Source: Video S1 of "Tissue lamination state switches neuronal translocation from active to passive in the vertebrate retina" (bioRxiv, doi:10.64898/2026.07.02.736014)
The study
The authors film bipolar cells, a type of retinal interneuron, in living zebrafish embryos before and after the retina becomes layered, and test what affects how the newborn cells move.

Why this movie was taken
It covers bipolar cells born at the apical surface, early in retinal development (imaging begins about 38-40 hpf). Title cards introduce the parts; the legend lists three, presumably shown in sequence. Part A, control: vsx1:GFP (cyan) labels bipolar cells, bactin:mKate2-RAS (magenta) labels cell membranes. Part B: StableMARK-NeonGreen (cyan) labels stable microtubules, vsx1:mKate2-RAS (magenta) labels bipolar cells. Part C: vsx1:GFP-CAAX (cyan) labels bipolar cells, heat-shock-induced Stathmin1-mKate2 (magenta) marks cells overexpressing this microtubule-destabilising protein. Dots mark tracked cells. A and C are light-sheet, B spinning disk; one stack every 5 min. Clock in hours:minutes, probably restarting in each part. Scale bar 10 µm. Which part the last frame belongs to, and which way is apical, are not certain.

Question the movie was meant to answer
How do apically born bipolar cells move after division, where are their stable microtubules, and does Stathmin overexpression affect the movement?

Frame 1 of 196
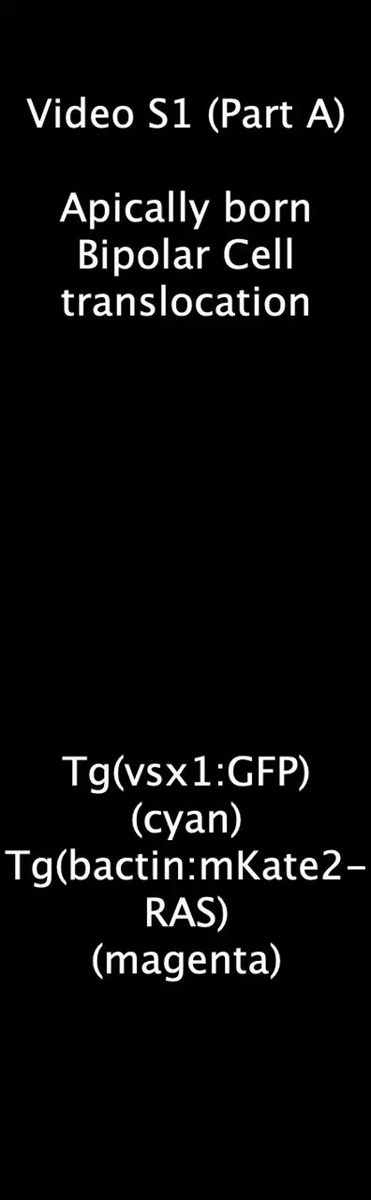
The system is the embryonic zebrafish retina at about 38-40 hpf, a pseudostratified neuroepithelium whose elongated progenitors span from the apical surface, facing the pigment epithelium, to the basal surface, facing the lens. In such epithelia, nuclei move to the apical surface to divide. A bipolar cell born there must then carry its soma inward to reach the future inner nuclear layer, where it will relay photoreceptor signals to ganglion and amacrine cells. Other newborn retinal neurons, such as ganglion cells, are known to translocate while keeping an apical process, with stabilised microtubules inside it. Whether bipolar cells use similar machinery is what the later parts address, by marking stable microtubules and by overexpressing Stathmin1, which sequesters tubulin and promotes microtubule disassembly.

Part A sets the unperturbed baseline: vsx1:GFP reports cells of the bipolar lineage, including committed precursors before their last division, while mKate2-RAS outlines the membranes of the surrounding tissue. The key readouts will be the direction, speed and persistence of soma movement after division, and whether cells stay attached apically. This opening frame is only the title card, so no cell is visible yet and the state of the tissue cannot be judged.

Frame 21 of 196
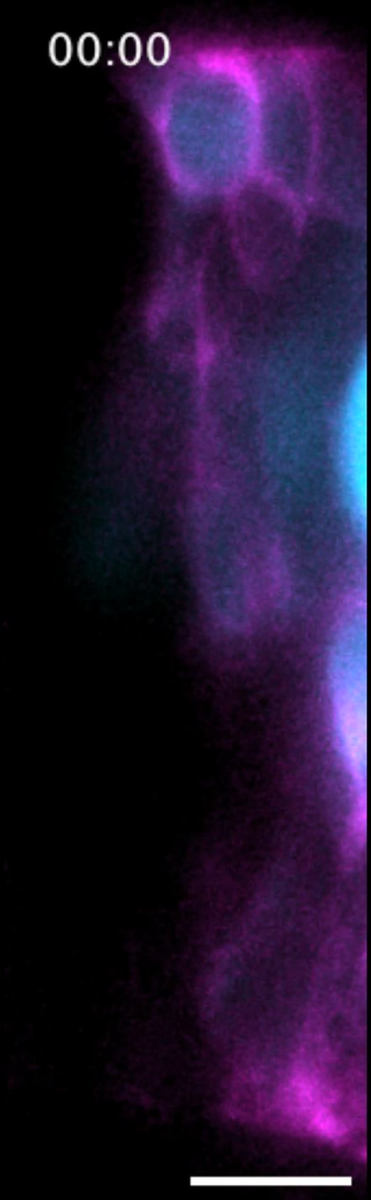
A vsx1-expressing precursor sits rounded at one edge of the neuroepithelium, probably the apical surface and probably in or just entering mitosis. Its soma is about 6 by 7 µm, with mKate2-RAS tracing a smooth, nearly oval membrane and GFP filling the interior evenly. Cells in such epithelia round up as the actomyosin cortex stiffens and hydrostatic pressure rises, making room for the spindle. No cleavage furrow is visible, so a newborn daughter that has not yet re-elongated remains possible.

Its GFP is much weaker than in two somata deeper in the tissue, which suggests that it switched on vsx1 more recently, although focal depth could also contribute. Those deeper cells may be bipolar cells born earlier, or precursors still cycling. Between the edges, thin membranes run lengthwise, as expected of cells spanning the roughly 70 µm thick epithelium. This is time zero, so no translocation has been seen yet.

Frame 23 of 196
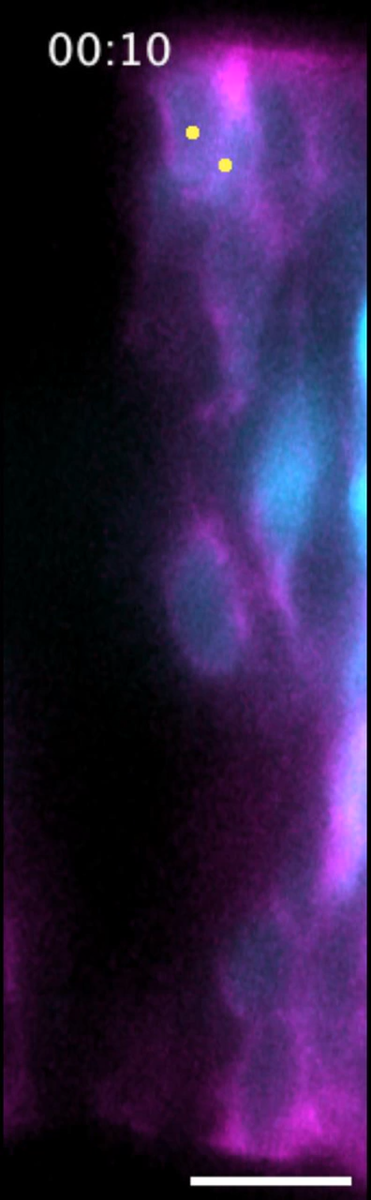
The rounded vsx1-expressing precursor has divided, settling the earlier ambiguity: it was a mother cell, not a re-elongating daughter. By 00:05 its round body has become a broader, obliquely stretched shape and the authors track two sister cells, although mKate2-RAS does not clearly resolve a furrow or membrane between them. An abrupt change within one 5-min interval fits anaphase and cytokinesis, and division at this edge strengthens the case that it is apical.

By 00:10 both tracked positions lie about 2 µm farther from that surface, still only about 3 µm apart. This could be the start of basal translocation, but re-elongation after mitosis or crowding by neighbours could produce so small a step. The strong membrane signal beside the pair might include apical attachments, but it was present before division.

The deeper vsx1 cells look sharper and brighter, probably because they entered the imaging plane, so this is not evidence of rising vsx1 expression.

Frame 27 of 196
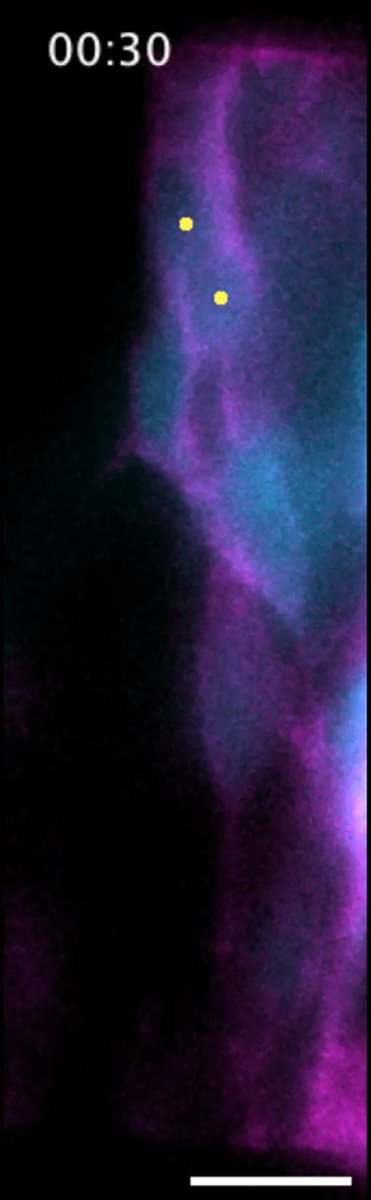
The two sister cells now move basally, away from the presumed apical surface, and have begun to separate. From 00:10 to 00:30 the tracked leading sister goes from about 7 to 15 µm deep and the trailing one from about 5 to 11 µm, roughly 0.3-0.4 µm/min. Their spacing grows from about 3 to 5 µm. Both centres shifting this far makes re-elongation alone an unlikely explanation and supports early soma translocation. The apparent backward step at 00:25 is unreliable, because that view nearly repeats 00:15.

The rounded outline has given way to a slender form, and a membrane strand runs from the apical surface alongside the pair. One or both sisters may keep an apical process there, although a neighbour's membrane could look the same. In newborn photoreceptors, stable microtubules in such a process drive basal movement; in dividing progenitors, crowding largely moves nuclei basally. This control cannot yet separate these. Deeper vsx1 cells shift in and out of plane, so their movement is unclear.

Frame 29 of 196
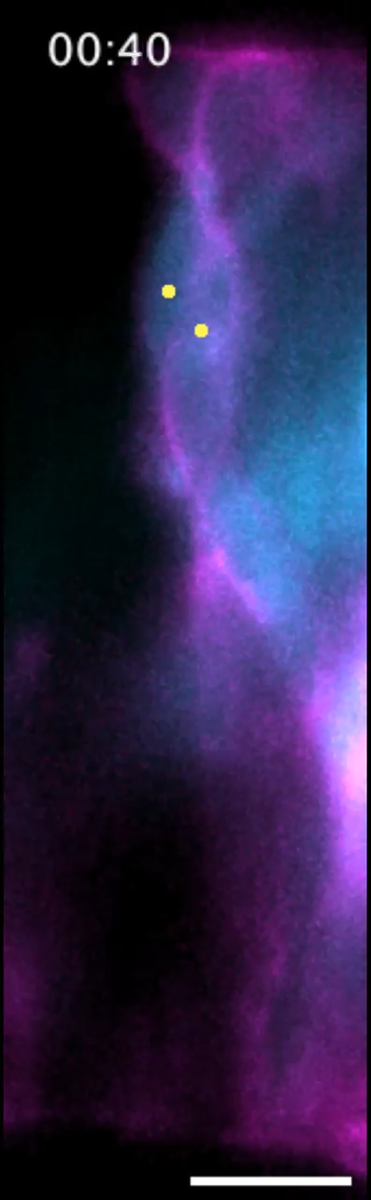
The two sisters keep moving basally, but in a burst rather than at a steady pace. The trailing sister advances about 3-4 µm between 00:30 and 00:35, and the leading one about 2-3 µm. Over the next 5 min both nearly stall, with the leading sister perhaps slipping back slightly, leaving them about 15 and 17 µm deep. Their spacing shrinks from about 5 to 3 µm, so the separation noted earlier was not lasting: they travel as a loose pair, with the lead fluctuating.

The membrane around the pair now tapers apically into a thin strand reaching the apical surface, strengthening the case that at least one sister remains attached there, although mKate2-RAS also labels neighbours. Such a process could house stabilised microtubules that push the soma inward, as in newborn photoreceptors. A spurt followed by a pause would also fit squeezing through crowded neighbours, so this control does not identify the force. The deeper vsx1 cells show no clear translocation.

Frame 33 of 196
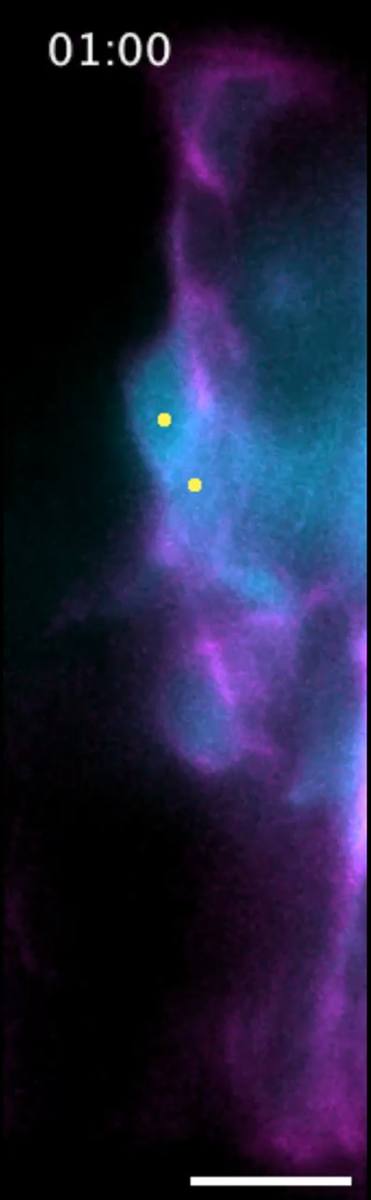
The two sister cells keep translocating basally, but they take their largest steps one after the other. The leading sister jumps about 6 µm between 00:40 and 00:45 while the trailing one barely moves. The leader then pauses as its sister covers about 4 µm, and both continue more slowly to about 23 and 27 µm deep. Their spacing peaks near 9 µm and returns to about 4-5 µm. Staggered steps suggest that each soma is moved individually rather than the tissue carrying both, although the leader's outline is too blurred to be sure of the full jump.

The trailing soma is now a distinct teardrop below a membrane strand that still leads to the apical surface, compatible with a retained apical process. Vsx1-negative profiles lie along this strand, so neighbours probably occupy the space behind the pair. Microtubule-based pushing and displacement by neighbours both remain possible. The trailing sister's stronger GFP could reflect reporter accumulation or better focus.

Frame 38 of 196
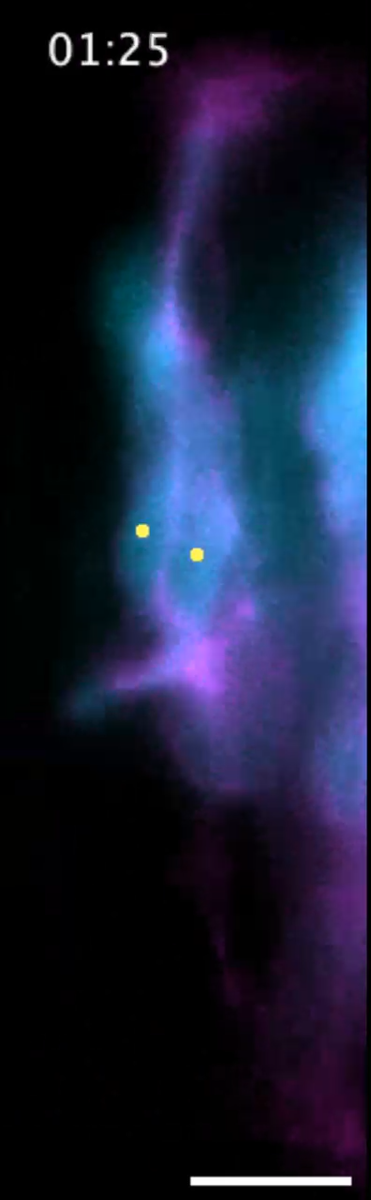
The two sister cells spend most of this interval pausing, then resume basal movement in one burst. From 01:00 to 01:20 their tracked centres fluctuate between about 23 and 27 µm deep with little net progress; by 01:25 they lie about 30 and 31 µm deep, a gain of 4-5 µm each. Because the bodies are long and their borders blurred, the small reversals and the exact size of the final jump are uncertain.

The cells now lie side by side and look stretched along the apicobasal axis. Faint GFP also fills part of the thin membrane strand leading toward the apical surface, better evidence than membrane signal alone that at least one sister keeps an apical process, although overlap with another vsx1 cell remains possible. The pause and joint burst weaken the earlier impression of independent steps: local crowding that gives way, or intermittent microtubule-based pushing, could explain both.

A lateral, GFP-tipped process below the pair cannot be assigned to either sister.

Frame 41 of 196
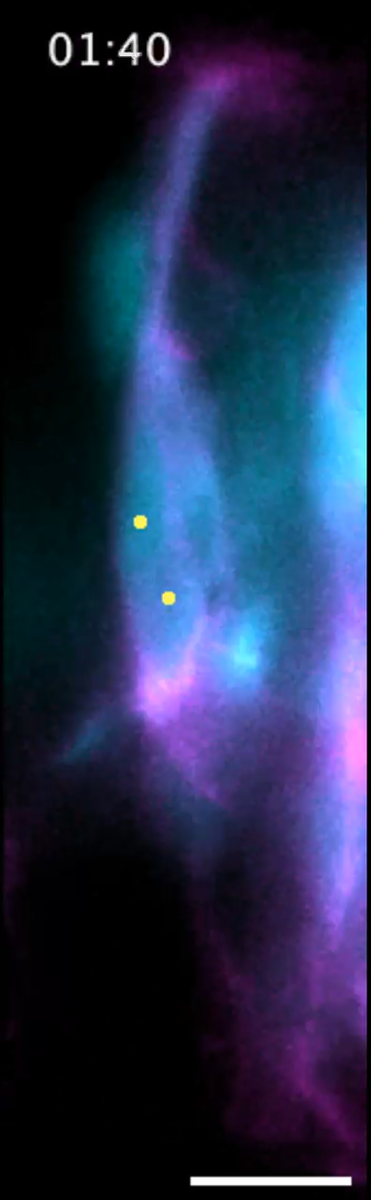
The sister cells' basal translocation slows sharply after the burst at 01:25, and they move out of step again. The leading sister gains about 1.5 µm by 01:30, then smaller steps to about 34 µm deep. The trailing one advances about 1 µm, slips back about 2 µm by 01:35 and then holds near 29-30 µm. Their spacing grows from about 4 to 5 µm, although the reversal is uncertain because their border is blurred.

GFP now fills the thin strand continuously from the elongated somata to the apical surface, about 15 µm, so at least one sister very probably keeps an apical process while its soma lies deep in the tissue. Such a process could house stabilised microtubules, but this part does not label them. Slowing could reflect resistance from neighbours or weakening drive.

Strong mKate2-RAS signal marks the pair's basal end, perhaps from membranes crowded or folded there. The GFP spot appearing beside it at 01:35 cannot be assigned to either sister.

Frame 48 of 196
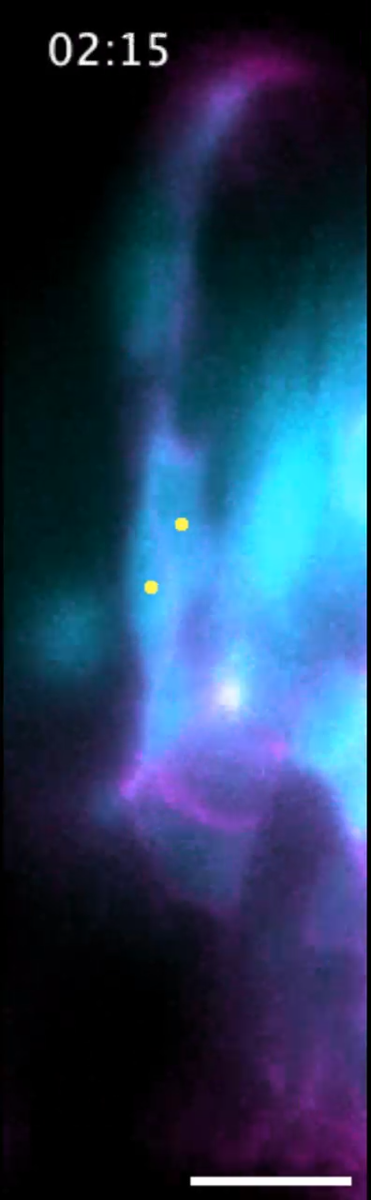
The sister cells' basal translocation stalls and gives way to back-and-forth movement. Their mean depth is about 31 µm at both 01:40 and 02:15, so an early advance at 01:45 was not kept. The former leader slips from about 35 to 30 µm deep by 02:00. Its sister then moves basally by 3-4 µm over 5 min, takes the lead and ends near 33 µm, with the former leader near 29 µm. This exchange assumes the tracks keep their sides, since no clear border separates the somata at 02:00. Opposite movements argue against tissue drift; weakened directional drive or jostling by neighbours could produce them.

The apical strand persists, still compatible with attachment, but another vsx1 cell overlaps it, making its GFP weaker evidence than my last note implied. The lateral process looks continuous with the pair's basal end at 02:00-02:05, so it may belong to a sister, perhaps exploring its surroundings.

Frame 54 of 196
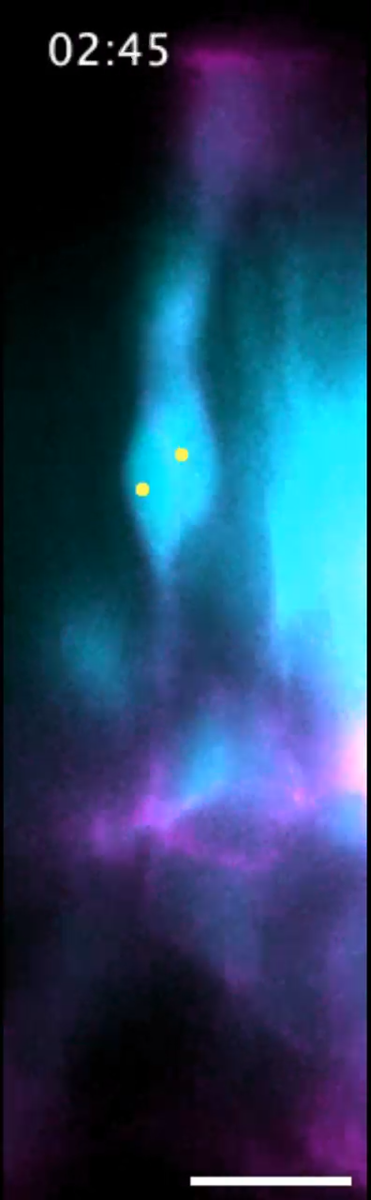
The two sister cells reverse: after hovering near 31-33 µm deep, both somata move back toward the apical surface. Between 02:30 and 02:35 their mean depth falls by about 7 µm to roughly 26 µm, then holds there to 02:45. The membrane-rich zone below them, perhaps the forming inner plexiform layer, stays in place, so tissue drift is unlikely, although a focal shift may exaggerate the jump. The stall in my last note was therefore not arrival at a final position.

The GFP-filled bodies withdraw from that zone into a compact spindle, while a thin membrane strand still leads basally, so at least one sister may keep a basal process as well as its probable apical one. Newborn photoreceptors also return apically, by actomyosin contraction after microtubule-dependent basal movement. A similar switch is possible here, as is displacement by crowded neighbours; this part labels neither force generator.

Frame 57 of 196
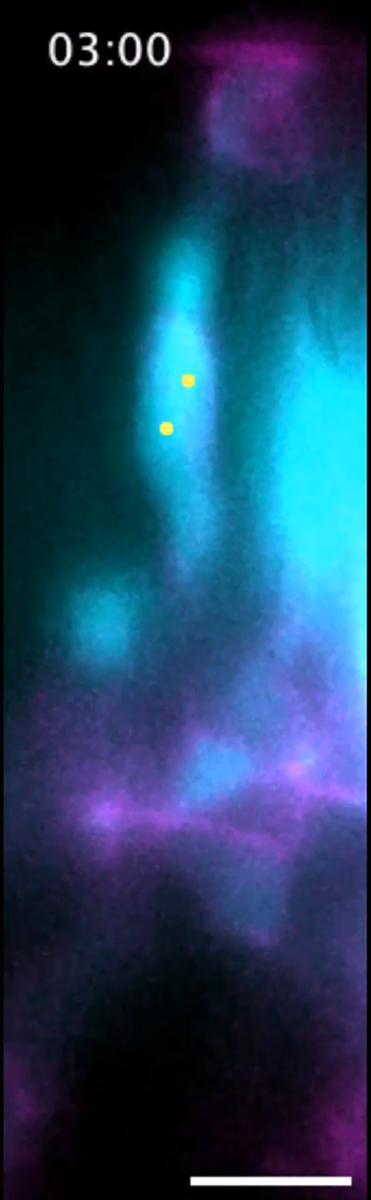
The two sister cells keep moving back toward the apical surface, so the reversal is sustained rather than a single jump. From 02:45 to 03:00 they rise from about 25 and 27 µm deep to about 20 and 23 µm. They move out of step: the more apical sister covers about 4 µm between 02:50 and 02:55 and then stops, while the other catches up more gradually. Their spacing briefly reaches 5 µm before returning to 3 µm. The membrane-rich zone below stays put, which again argues against tissue drift and makes a focal artefact a weaker explanation.

The GFP-filled bodies lengthen apicobasally, with a tapering tail trailing basally. Actomyosin contraction behind the soma, pulling from an apical process, or displacement by neighbours could each produce this.

A dim vsx1-positive profile at the apical surface becomes rounder by 03:00, perhaps a precursor preparing to divide. Its membrane earlier merged with the strand above the pair, so some of the apical process I assigned to the sisters may belong to this cell.

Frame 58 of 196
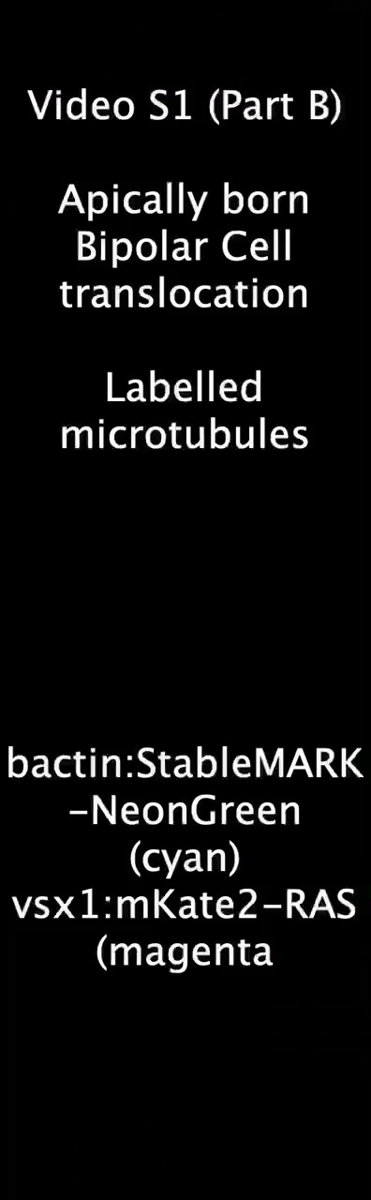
Part A ends with the two sister cells unsettled: by 03:00 they had moved basally to about 31 µm deep and returned to 20-23 µm, so their final positions are unknown. Bipolar cell translocation in this control is therefore bidirectional, but its force generators remain unidentified.

This title card opens Part B and shows no tissue. StableMARK is a rigor kinesin-1 that binds preferentially to long-lived microtubules. The bactin promoter is broadly active, so neighbours should carry it too; vsx1:mKate2-RAS now restricts the membrane label to the bipolar lineage, which should help show whose apical process is whose.

If stable microtubules push the soma basally, as proposed for newborn photoreceptors, they should fill the apical process during inward movement and perhaps diminish before any return. Labelling throughout both phases would argue against simple loss as the switch. Even a match would be correlative, and high StableMARK levels can themselves stabilise microtubules, so Stathmin1 in Part C is the functional test.

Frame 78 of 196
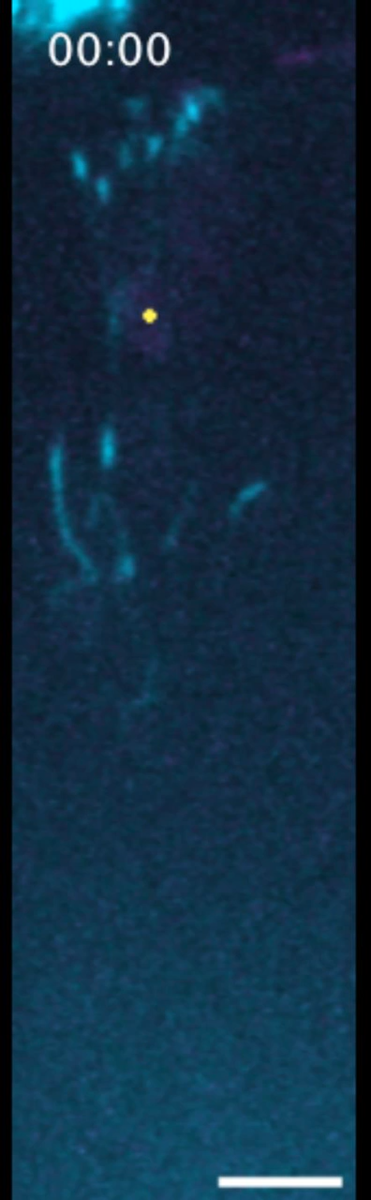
Part B opens with a single tracked bipolar-lineage cell whose soma shows only weak vsx1:mKate2-RAS, probably because the reporter has only recently been switched on or is sparsely expressed. Its dot lies roughly 13-17 µm from a cluster of StableMARK spots that probably lies near the apical surface. If so, the soma is already some way into the tissue at the start of this clock, although its birth is not shown and the orientation is uncertain.

Stable microtubules are restricted to a few structures: the apical spots, a faint streak along one side of the soma, and deeper filaments, one curved and about 12 µm long. The spots could be ends of microtubule bundles in apical processes, or cilia. No continuous bundle links them to the soma, and the faint membrane label does not show which structures belong to this cell. Despite the broadly active promoter, labelling is sparse, which could reflect mosaic expression or few long-lived microtubules. No movement can be judged yet.

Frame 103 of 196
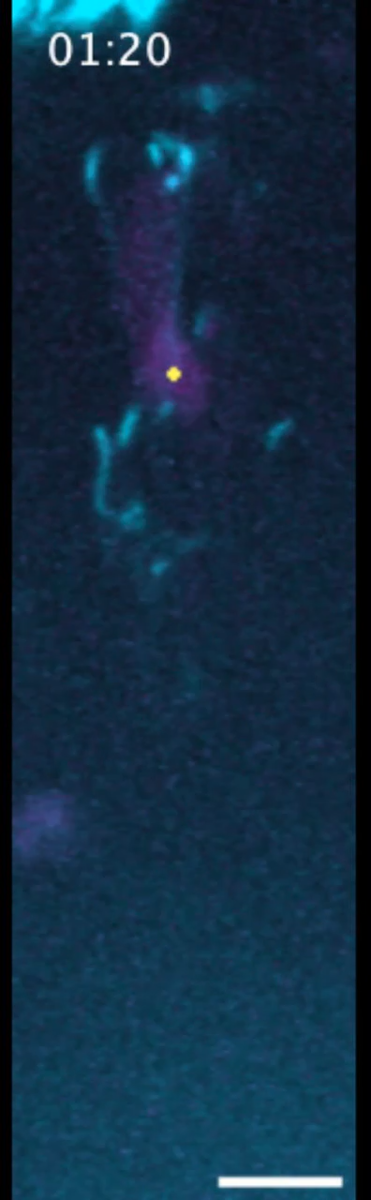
The bipolar-lineage cell moves its soma basally, along with stable microtubules that already reach it from the apical side. After almost no movement in the first 20 min, the tracked soma advances about 5 µm between 00:20 and 01:00, mostly after 00:30, then shows no net gain by 01:20. That is about 0.14 µm/min, slower than the early sisters in Part A.

A thin StableMARK line joins the apical cluster to the soma by 00:25-00:30, before most of the advance, supplying the link missing from the opening frame. By 01:00, where the authors' arrow marks it, it spans roughly 10 µm from the cluster to the top of the soma, and it persists through the stall. Its early arrival fits microtubule-based pushing, but it is not sufficient for continuous motion. A second, fainter line runs from a neighbouring apical spot toward the other flank, so two cells may be superimposed here.

As vsx1:mKate2-RAS brightens, the cell appears as a tapered soma with an apical extension up to 5 µm wide, which a sister or neighbour may overlap. Deeper curved bundles lie outside the soma and probably belong to other cells.

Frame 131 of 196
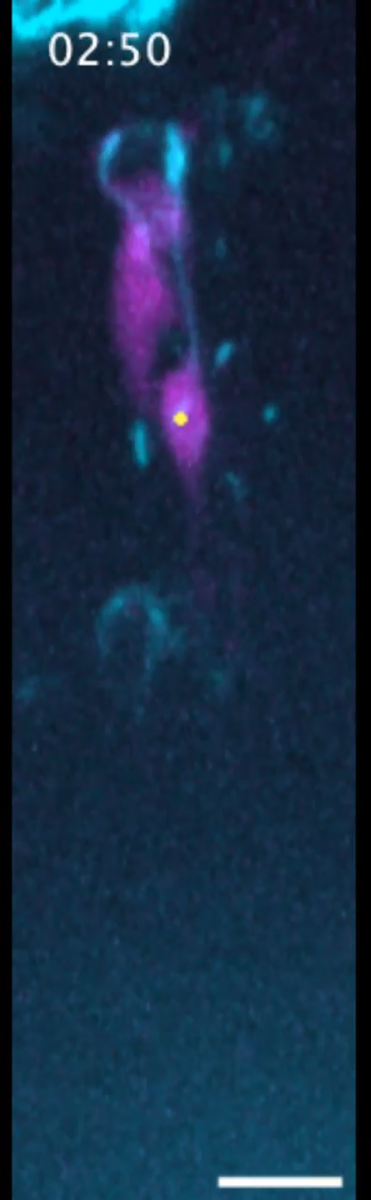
The bipolar-lineage cell keeps translocating basally, slowly and unevenly, while its stable microtubules remain in the apical process. Its soma first slips apically by about 2.5 µm to 01:35, regains most of this within 5 min, and then advances to about 3.7 µm deeper than at 01:20 by 02:45, where it holds. As the vsx1 reporter brightens, the soma narrows into a spindle and a faint process extends basally from it.

The StableMARK line now clearly runs almost 20 µm from the apical cluster into the soma, ending in a short streak in its apical half. Bundles reaching the soma from behind suit pushing, or a track for motors, but the line persists through the slip and the pauses, so its presence alone cannot set the pace.

The wide extension in my last note was mostly a second vsx1-positive cell, now resolved more than 10 µm more apically, possibly the sister. The second, fainter line enters its apical end, so stable microtubules may be polarised there too without similar basal progress. The deeper StableMARK arc stays separate from the tracked soma.

